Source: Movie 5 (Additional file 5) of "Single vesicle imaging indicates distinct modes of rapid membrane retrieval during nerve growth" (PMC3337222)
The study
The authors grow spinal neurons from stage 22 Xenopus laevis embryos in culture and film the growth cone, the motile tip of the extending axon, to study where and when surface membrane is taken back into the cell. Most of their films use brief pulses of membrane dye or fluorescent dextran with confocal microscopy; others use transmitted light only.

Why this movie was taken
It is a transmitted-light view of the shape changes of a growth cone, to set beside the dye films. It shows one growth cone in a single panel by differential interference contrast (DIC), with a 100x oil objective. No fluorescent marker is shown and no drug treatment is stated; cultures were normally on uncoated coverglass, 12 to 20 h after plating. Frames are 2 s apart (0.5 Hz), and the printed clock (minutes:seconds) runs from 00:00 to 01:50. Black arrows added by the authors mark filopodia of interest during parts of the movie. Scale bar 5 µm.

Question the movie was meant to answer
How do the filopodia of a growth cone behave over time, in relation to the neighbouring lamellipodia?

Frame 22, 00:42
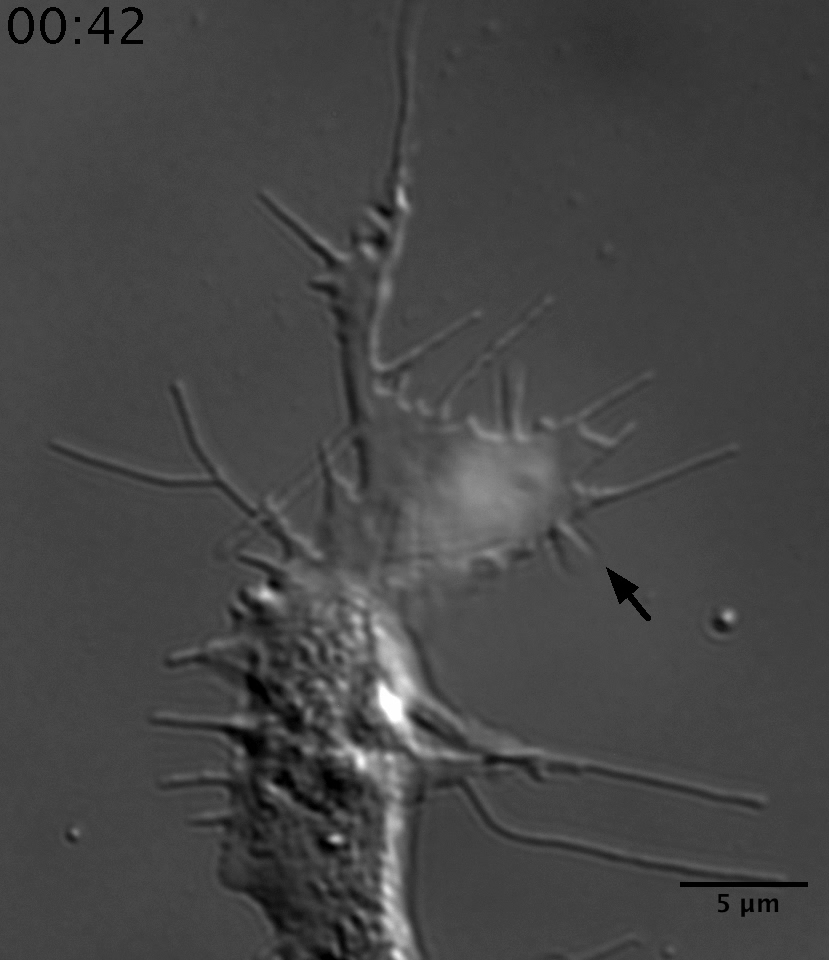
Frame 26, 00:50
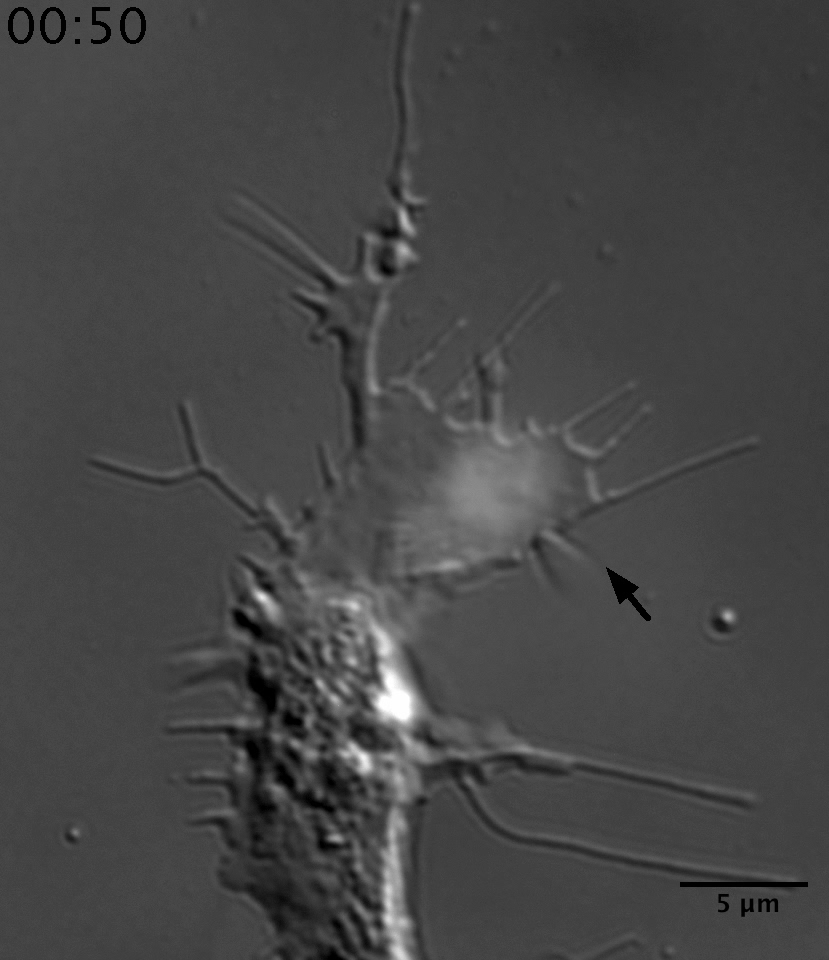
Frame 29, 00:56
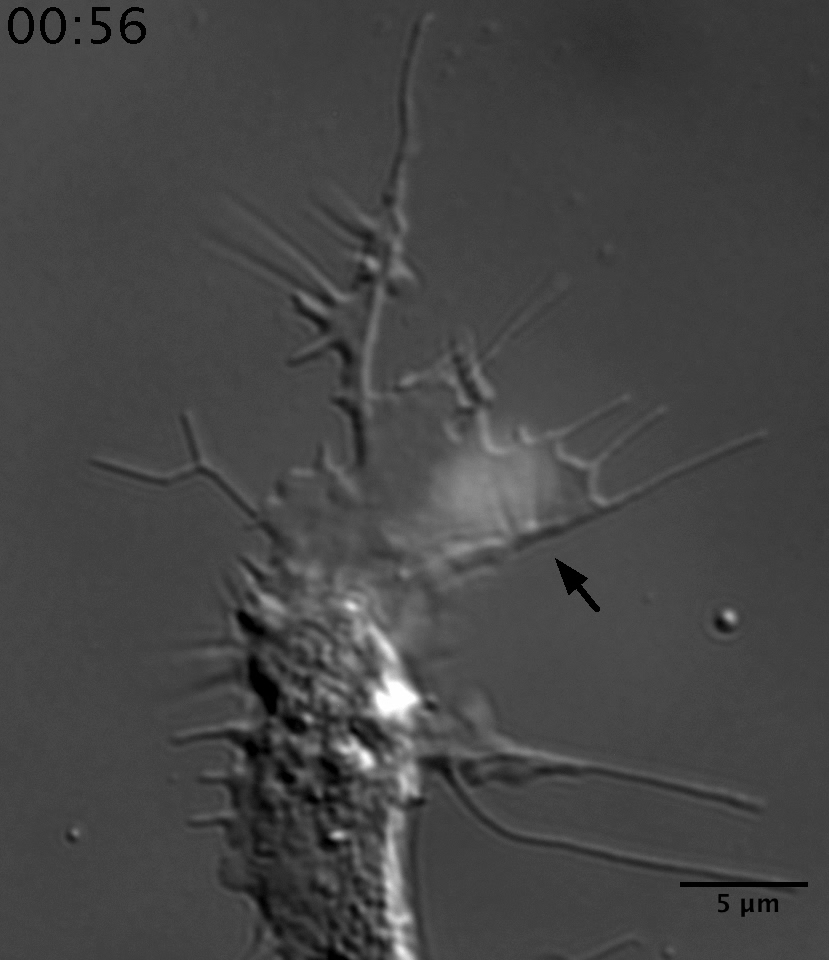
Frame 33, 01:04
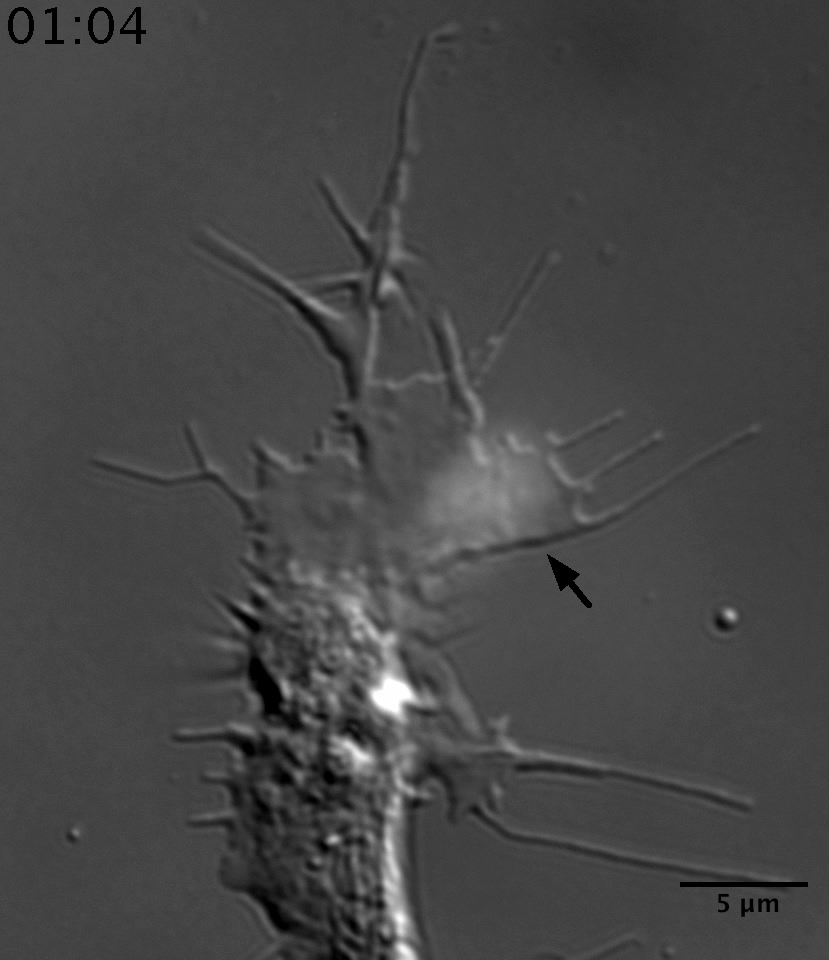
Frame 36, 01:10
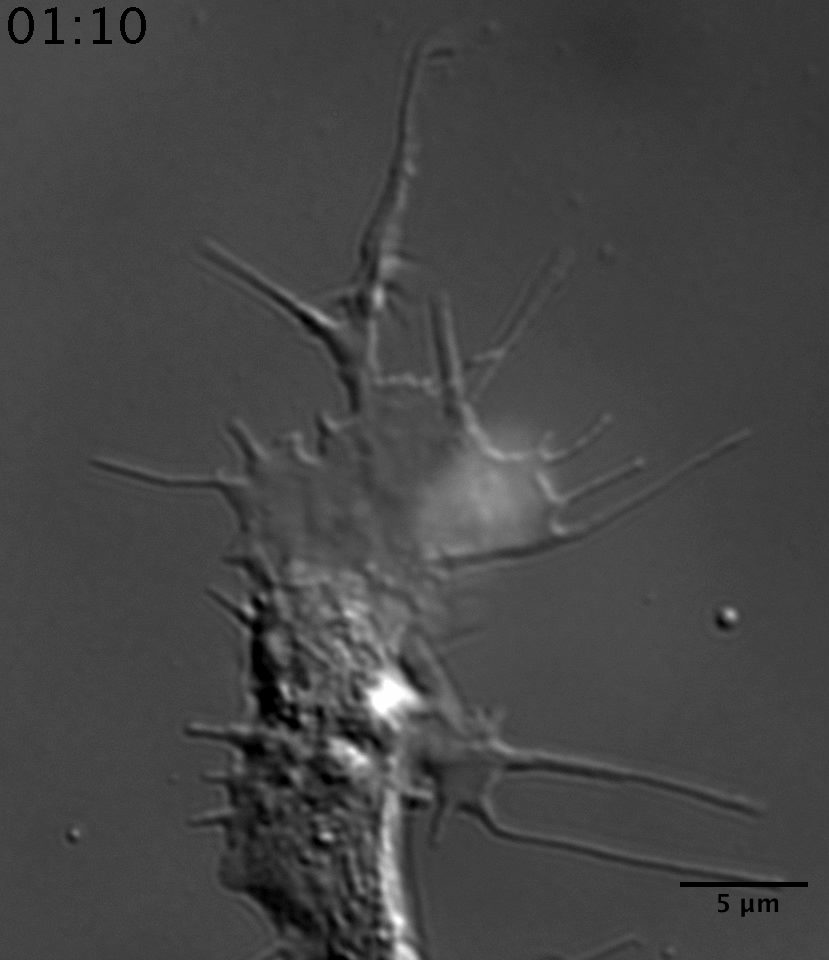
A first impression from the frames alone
Young filopodia foreshorten to a knob, then aligned straight lines appear across the sheet and fade. Seen: two short spikes blur at 00:52, become a knob at 00:54 and are gone by 00:56. Straight lines then cross the adjoining sheet, sharpen at 00:58 and fade within about 4-6 s as the margin smooths. Inference: the filopodia tipped up and folded back onto the upper surface, a way to lose filopodia without shortening from the tip that would place membrane against membrane. Alternatives are ribs inside the sheet coming into focus and independent disassembly of the spikes.

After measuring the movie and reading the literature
Nerve-tip spikes flip back onto their own sheet
In one event, two short spikes at the edge of a growing nerve tip appear to tilt up, flip over onto the neighbouring sheet and vanish within seconds, exactly as the source paper itself reports and prints in a figure.

What cannot be settled comes first. This is one event, with two spikes, in one growth cone, filmed in a single DIC plane every 2 s. Height was not measured, and nothing here tests membrane fusion or uptake.

Within those limits the reader's observation is right. Two spikes grow at the rear corner of the right lamellipodium to about 2.7 and 2.3 µm at 00:50. At 00:52 their outer parts blur and visible length falls to 1.8 and 1.6 µm. At 00:54 a round knob sits at their common base; at 00:56 the outside is clear and faint lines fan from that place across the sheet. Line contrast on the sheet stays at 4.0-7.6 grey levels from 00:38 to 00:54, rises to 12.9 at 00:56 and 28.6 at 00:58, and falls to 10.0 by 01:04.

A focus change would be the cheapest explanation. Texture of the growth-cone body shows none across the event, while the same measure picks out frames at 00:12-00:14 that really are out of focus. The nearby bead is no good as a focus gauge, and it shifts by about 1 px at 00:56 when a second bead does not.

The best reading is a fold: the spikes tip out of focus, are briefly seen end-on, and come down on the sheet. The lines are paired and start where the spikes did. Against it, the lines reach about 3.3 µm, longer than the last in-focus spikes, although blurred tips make those lengths lower bounds. Internal bundles, or a fold beneath the sheet, cannot be strictly excluded. I give the fold onto the sheet about 90%.

Of four other movies opened, one repeats it: in dye movie S4 a filopodium lifts, leaves a bright spot at the margin and becomes a streak of puncta on the sheet. S7, the same growth cone earlier, shows a spike shrinking to a ring but no line afterwards. No case was seen in the parts of S3 and S9 sampled. I therefore claim nothing about how common it is.

The source paper reports this exact event. Figure 4B prints it with red arrows, and its legend says that a filopodium lifts out of focus, collapses atop a lamellipodium and disappears. Figure 12 draws the mode and plots its frequency, and the text gives filopodial-lamellipodial retrieval in 55% of growth cones. A later paper on filopodial rotation, PMC8960877, concerns related three-dimensional motion. All that is left over is that two spikes, not one, flip together. Both the observation and the inference hold, and neither is new.

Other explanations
1) Internal ribs or actin bundles appear as the spikes disassemble independently: about 5%. For: lines are longer than the spikes and run toward a ruffle on the far margin; no actin label. Against: absent at 00:38-00:54, steady focus, start at the knob. 2) Fold beneath the sheet: about 3%; not excluded by DIC, though the lines come into sharp focus. 3) In-plane shortening from the tip: about 1%; visible length does fall at 00:52, but with blur, then a knob and lines. 4) Focus step, drift or frame artefact: about 1%; body texture steady while the same measure detects real defocus; only one bead moves, by about 1 px.

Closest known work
PMC3337222, source (opened): same event, same growth cone, same interpretation; it speaks of one filopodium where its panels and the movie show two. PMC8960877 (opened at keyword passages): filopodia rotate, sweep and buckle in three dimensions; related motion, but the passages read describe no flip onto the sheet with absorption. PMC4167701 (not opened, abstract opening only): filopodia adhesions and lamellipodium cycles in fibroblasts; different process. Left as new: only the count of two spikes flipping together.

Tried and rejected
Focus artefact: tested with body texture, positive control 00:12-00:14 passed. Bead contrast as a focus gauge: withdrawn, it fails on the control frames. Drift: the right bead moved about 1 px, the left did not. Pre-existing ribs: no lines before 00:56 above the sheet baseline. Outside-area count: unusable because of the moving arrow and margin. Second fold at 00:30-00:44: lines present, source unclear.

